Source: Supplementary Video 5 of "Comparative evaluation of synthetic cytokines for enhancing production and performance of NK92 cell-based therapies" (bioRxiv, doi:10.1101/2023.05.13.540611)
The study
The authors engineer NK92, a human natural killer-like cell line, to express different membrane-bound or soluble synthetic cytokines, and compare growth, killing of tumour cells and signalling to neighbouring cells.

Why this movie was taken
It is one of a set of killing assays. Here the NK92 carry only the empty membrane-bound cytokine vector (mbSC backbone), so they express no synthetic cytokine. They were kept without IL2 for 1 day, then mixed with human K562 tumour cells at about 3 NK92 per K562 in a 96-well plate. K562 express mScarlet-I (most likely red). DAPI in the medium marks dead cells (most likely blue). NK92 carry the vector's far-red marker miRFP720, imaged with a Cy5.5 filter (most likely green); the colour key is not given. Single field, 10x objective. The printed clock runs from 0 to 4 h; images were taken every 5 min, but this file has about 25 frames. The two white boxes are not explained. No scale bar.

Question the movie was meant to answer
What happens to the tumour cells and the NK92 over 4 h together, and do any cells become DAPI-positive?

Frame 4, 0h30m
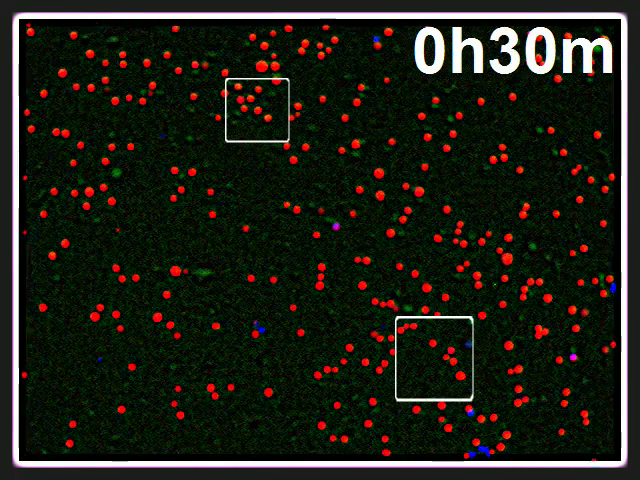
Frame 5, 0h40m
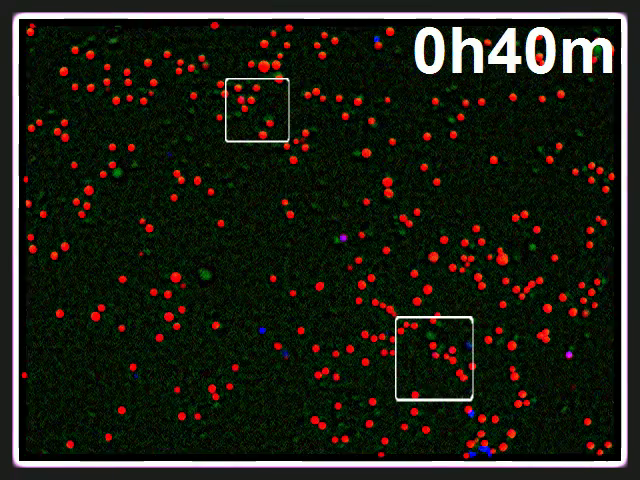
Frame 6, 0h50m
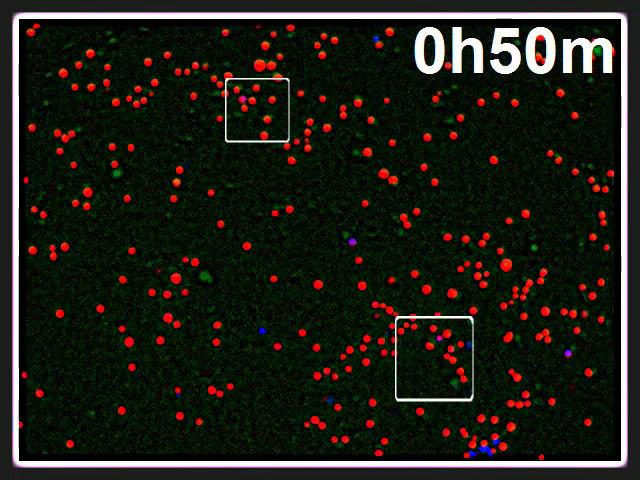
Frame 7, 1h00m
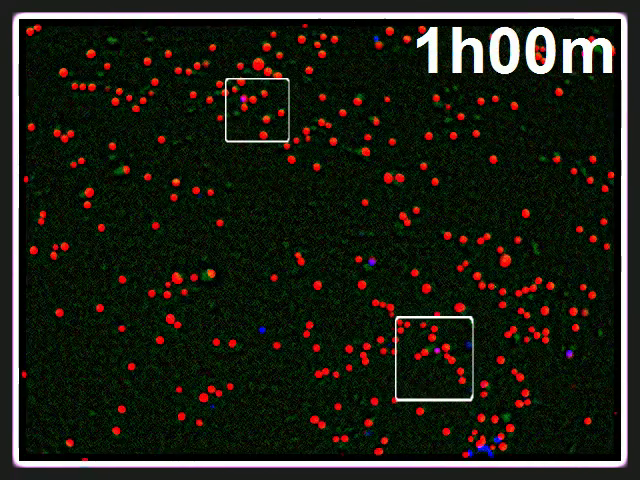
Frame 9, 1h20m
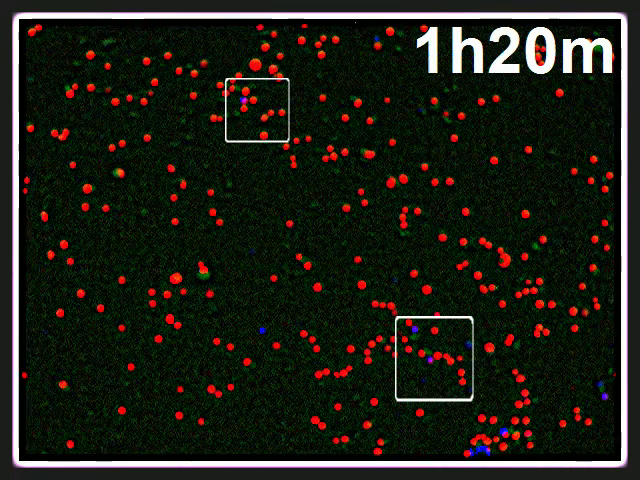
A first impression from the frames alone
An NK92 appears to stay with its dead target for about 3.5 h, including during long-distance drift. Seen: faint miRFP720 lies beside this K562 from about 0h30, is still beside it after it travels many cell diameters between about 0h50 and 1h20, and remains while the target empties and up to 4h00. Established: cytotoxic cells usually detach after the target dies, which permits serial killing. Inference: if this is one NK92, it failed to release a corpse for hours, and slow detachment could limit killing as much as weak lysis. The NK92 is near detection limit, so a swap of partners cannot be excluded.

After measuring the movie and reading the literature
A killer cell stays beside its dead target
In one killing-assay movie, one dying leukaemia cell keeps a single faint killer-cell-like spot touching it for three and a half hours, even while the two travel together across the field, but whether the killer cell is actively holding on or merely stuck cannot be told.

What cannot be tested comes first: this file has 10-min frames, a faint NK92 label and no synapse or early-death marker, so identity is inferred and the cause of staying together is untested. Everything below is one pair in one movie.

What is seen. A K562 near the centre begins to take up DAPI at 0h20 while still strongly red, with faint far-red (green) at its left edge. From 0h30 to 4h00 one compact green blob touches it in 22 of 22 frames while the red label empties. The spot is weak: in 3 of 22 frames it does not exceed the random 95th percentile. Yet only 0.4% of 245 displaced tracks score as continuously accompanied. Its bearing swings around the corpse in transit, which a halo would not do, and the K562-only movie has no comparable signal.

Is it one NK92? Probably (about 0.8). The pair moves about 170 px, roughly 20 cell diameters, by 1h20. Early on the whole field was still shifting (28-41% of neighbouring positions kept), but during the 67-px jump 84% were kept, so new partners at each frame are improbable. Once parked, bearing is steady, although a second blob sits 23-27 px away in five frames.

What moves it? Two of two unaccompanied DAPI-positive particles drift in similar directions at similar speed, so passive flow suffices.

Alive? Blue on the blob side is about 4.8 against 3.7 elsewhere around the corpse, a small excess, but DAPI-positive objects read 30-75. There is no detectable DAPI entry; early apoptosis is not excluded.

What does it mean? Active failure to release and passive sticking remain about equally good. 'Slow detachment limits killing' is unsupported: only 1 of 7 long dead-cell tracks here shows continuous contact, and another corpse loses its partner signal after about an hour, though crowding masks green. Other arms give 2/53, 2/14 and 0/48, the displayed cases involving several or changing NK92; these counts are confounded and show no cytokine effect.

Is it new? Figs 3, 5, 6 and 8 plot bulk growth, counts or inhibition, with no dwell time. Staying attached after lysis is established in primary NK cells (PMC1828617), and about 30% of CD16-bearing NK92 had not left antibody-coated dead targets by the end of 8 h (PMC6122987). What remains is one example with K562, without IL2: a new case of a known behaviour.

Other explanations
1) Partner swap: about 0.15-0.2. For: 10-min frames, weak label, a second blob 23-27 px away in f9-13, shape changes (elongated f12). Against: one contacting blob in 22/22 frames, stable bearing after f9, shifted-track control 0.4%.
2) Dead or dying NK92 stuck to the corpse: about 0.15 (overlaps with the best explanation). For: passive motion, parked for 2.7 h, small blue excess (about 1 grey level) on the blob side, control NK92 decline over days in Fig. 3B. Against: blue far below DAPI+ objects.
3) Passive adhesion or tether without a synapse: about 0.4, not excluded; no marker.
4) NK92 towing the corpse: <0.1. Unaccompanied DAPI+ particles move alike (2/2).
5) Bleed, halo or noise: <0.03. Bearing rotates; little green in K562-only control or beside unaccompanied drifting particles.
6) K562 debris or bleb: <0.05. Not seen in K562-only movie.

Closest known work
Nearest: PMC6122987 (opened). By the end of 8 h imaging 70+/-7% of NK92/CD16-WT had detached from killed Daudi-rituximab (so about 30% had not), against 10+/-14% of NK92/CD16-S197P; one is shown dying still attached. Primary NK: 60+/-14% detached from lysed targets. Same: NK92 staying on corpses for hours. Differs: CD16-transfected NK92, antibody-coated Daudi, no IL2-withdrawal question. Left as new: one example with K562, no antibody in the described protocol, IL2 withdrawal, and co-drift.
PMC1828617 (opened): 'Some NK cells also stayed attached to target cells after lysis was complete'; primary IL2-activated NK, 221 targets.
PMC5216932 (opened): NK92-MI contacts often >1 h, primary NK <10 min; U-2 OS; not specifically after death.
PMC8008054 (opened): time to detachment after kill measured in ADCC.
Jenkins 2015 (caspase inhibition prolongs contact) only as cited in PMC6122987; not opened.
PMC2980494, PMC4820656, PMC5562680, PMC3464457 opened; no matching dwell result in the passages found.

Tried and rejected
Fair dwell comparison between arms: not possible (display scaling, far-red versus YFP label, NK92 density, clustering, red cells masking green). The counts obtained do not show more retention without cytokine: 1/7 here against 2/53, 2/14 and 0/48, small and confounded. The 0.82 contact of one K562-only track is threshold noise (threshold 10 there against 53 here; no partner visible). Active towing rejected: unaccompanied particles drift alike. My first statement that neighbours were still throughout transport was too broad: true for f6-f9 (71-84% matched), not f4-f6 (28-41%). Further literature searches gave nothing closer.

